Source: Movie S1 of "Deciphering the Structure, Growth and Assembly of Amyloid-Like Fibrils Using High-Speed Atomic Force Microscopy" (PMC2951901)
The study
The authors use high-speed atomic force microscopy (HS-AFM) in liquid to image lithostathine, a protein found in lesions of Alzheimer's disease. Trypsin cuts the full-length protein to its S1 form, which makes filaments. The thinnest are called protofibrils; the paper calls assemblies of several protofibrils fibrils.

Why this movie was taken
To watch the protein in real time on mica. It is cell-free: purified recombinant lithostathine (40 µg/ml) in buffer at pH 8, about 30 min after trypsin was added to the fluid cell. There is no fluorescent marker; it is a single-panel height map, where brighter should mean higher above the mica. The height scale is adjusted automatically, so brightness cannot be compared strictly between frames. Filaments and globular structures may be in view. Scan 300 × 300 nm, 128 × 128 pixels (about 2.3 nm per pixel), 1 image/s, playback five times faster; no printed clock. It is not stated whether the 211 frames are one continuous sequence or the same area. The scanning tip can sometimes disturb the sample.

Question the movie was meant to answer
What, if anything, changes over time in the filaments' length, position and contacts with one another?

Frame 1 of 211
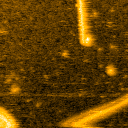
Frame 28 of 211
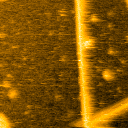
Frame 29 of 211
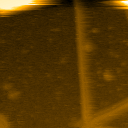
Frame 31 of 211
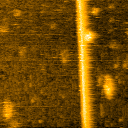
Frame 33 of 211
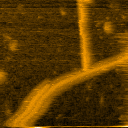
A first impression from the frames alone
A filament end sits still, then advances about 140 nm in a rapid burst. Seen: the end does not move for about 9 frames, then advances in every frame in uneven steps until it meets its neighbour. Meanwhile the globules and the second filament share only a small drift. If frames are consecutive, the pace is about 23 nm/s. Inference: this is either very fast S1 addition that starts abruptly, which suggests an end that switches between inactive and active states, or the whole filament sliding lengthwise. The far end stays out of view, so the cause is open. Switching between pause and burst would be an unusual kinetic signature for a simple stacked filament.

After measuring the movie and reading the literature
Protein filament tip waits, then races forward
In one filament, the end stays put for about eight images and then advances about 22 nm per image until it reaches a neighbouring filament, a blocked-then-growing pattern that the source paper already describes and illustrates with this movie.

What cannot be shown comes first: this movie never shows the filament's far end, so growth and sliding cannot be separated for this filament, and what causes the wait was not tested.

What is seen, in one of one end whose start is in view, is clear. Lithostathine cut by trypsin forms straight filaments on mica. Measured against a globule on the surface, one filament end holds its place through frames 1-8 with a scatter of 0.9 nm, creeps about 4 nm in frame 9, then advances in every frame until it meets a second filament in frame 16. Travel to frame 15 is about 140 nm, at about 22 nm per image. The slope survives a change of landmark and a higher threshold (22-24 nm per image); the lowest threshold fails at contact, and individual step sizes around frames 12-13 change with threshold. Thus steady fast advance is secure, and a detailed pattern of uneven steps is not. Landmarks do not share the motion, no frames repeat and no scene jump occurs during the run, though a missing frame cannot be wholly excluded.

Indirect evidence favours growth. There is no visible bend or shift at contact. A second filament here and a stacked protofibril in Movie S2 advance at a comparable pace in other directions. The paper shows one of two joined protofibrils lengthening beside a fixed partner. My own search for moving texture failed its control. The pause-then-run pattern could not be tested in either other movie.

Eight still frames followed by fast advance do not fit a single constant addition rate, so a blocked and a growing state is a fair description of this event. Whether the block is a property of the end is unknown. The waiting end lay at a globule, which suggests an obstacle; but elsewhere in this movie a protofibril end appears stalled across frames 33-173 without an obvious globule (by eye). Unequal steps could come from random addition of small units (inference, six steps), so they are not an unusual signature.

The source paper already reports the finding: its Discussion describes a blocked state and a processing state, gives Movie S1 as the example, and leaves open whether the substrate is responsible. It also raises and rejects sliding. Fig. S1 plots only the moving phase. Growth-pause alternation has been measured over many events in hydrophobin rodlets. The observation stands; beyond the numbers for this one event, nothing substantive is new.

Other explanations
1) Lengthwise sliding (about 12%). FOR: far end unseen; the authors themselves raise it. AGAINST: no bending or sideways shift, and Fig. 3A's independent growth, which is a different filament. Not excluded for this filament. 2) Block set by the side globule or by the mica, rather than by an intrinsic end state (about 40%; compatible with growth and so overlapping the main reading). FOR: the end lies at the globule in frames 1-8. AGAINST the globule: it stays on the flank afterwards without clear volume loss (noisy), and the end of a laterally attached protofibril on the lower filament appears, by eye, to stay in place across frames 33-173 with no obvious globule, so ends can be stalled without one. Contact with the mica or the partner filament stays possible. 3) Tip-driven or tip-released motion (about 5%). FOR: the run is along the likely slow-scan direction. AGAINST: the second filament and the S2 protofibril run in other directions. 4) Missing or spliced frames (about 5%). AGAINST: advance in every frame, small drift and no scene jump; not fully excludable. 5) Drift or display scaling: rejected, because landmarks do not share the motion.

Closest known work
PMC2951901 (source, opened): same movie and same two-state reading; it does not plot the pause or individual steps, and nothing substantive is left as new. PMC12912973 (hydrophobin RolA by HS-AFM, passages opened): rodlet ends alternate growth and pause states with exponential dwell times (means 61.0 and 75.6 s), read as two structural states of the end and described as likely universal for amyloid. Differs: another protein, far slower (about 8-12 nm/min against about 21 nm/s here), many events, both ends in view. Not opened beyond the opening in a check: PMC4756677 (theory of switching-dependent filament growth) and PMC10323017 (alpha-synuclein; stop-and-go considered and excluded as the source of two-phase bulk kinetics).

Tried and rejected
Texture correlation along the body to tell sliding from growth: uninformative, since the pause frames used as positive control also lacked a zero-shift peak. Side globule volume: too noisy (23-52 in frames 1-8, 41-86 from frame 9, arbitrary units). First S2 tracker failed; the replacement step fit is rough and did not resolve the end before frame 9. Second-filament track used a globule cut by the image top in frames 36-39, so single steps are approximate. Step-by-step kinetics: not robust to threshold at frames 12-13, and threshold 0.35 fails at contact. Stalled protofibril end in frames 33-173: judged by eye, not tracked.

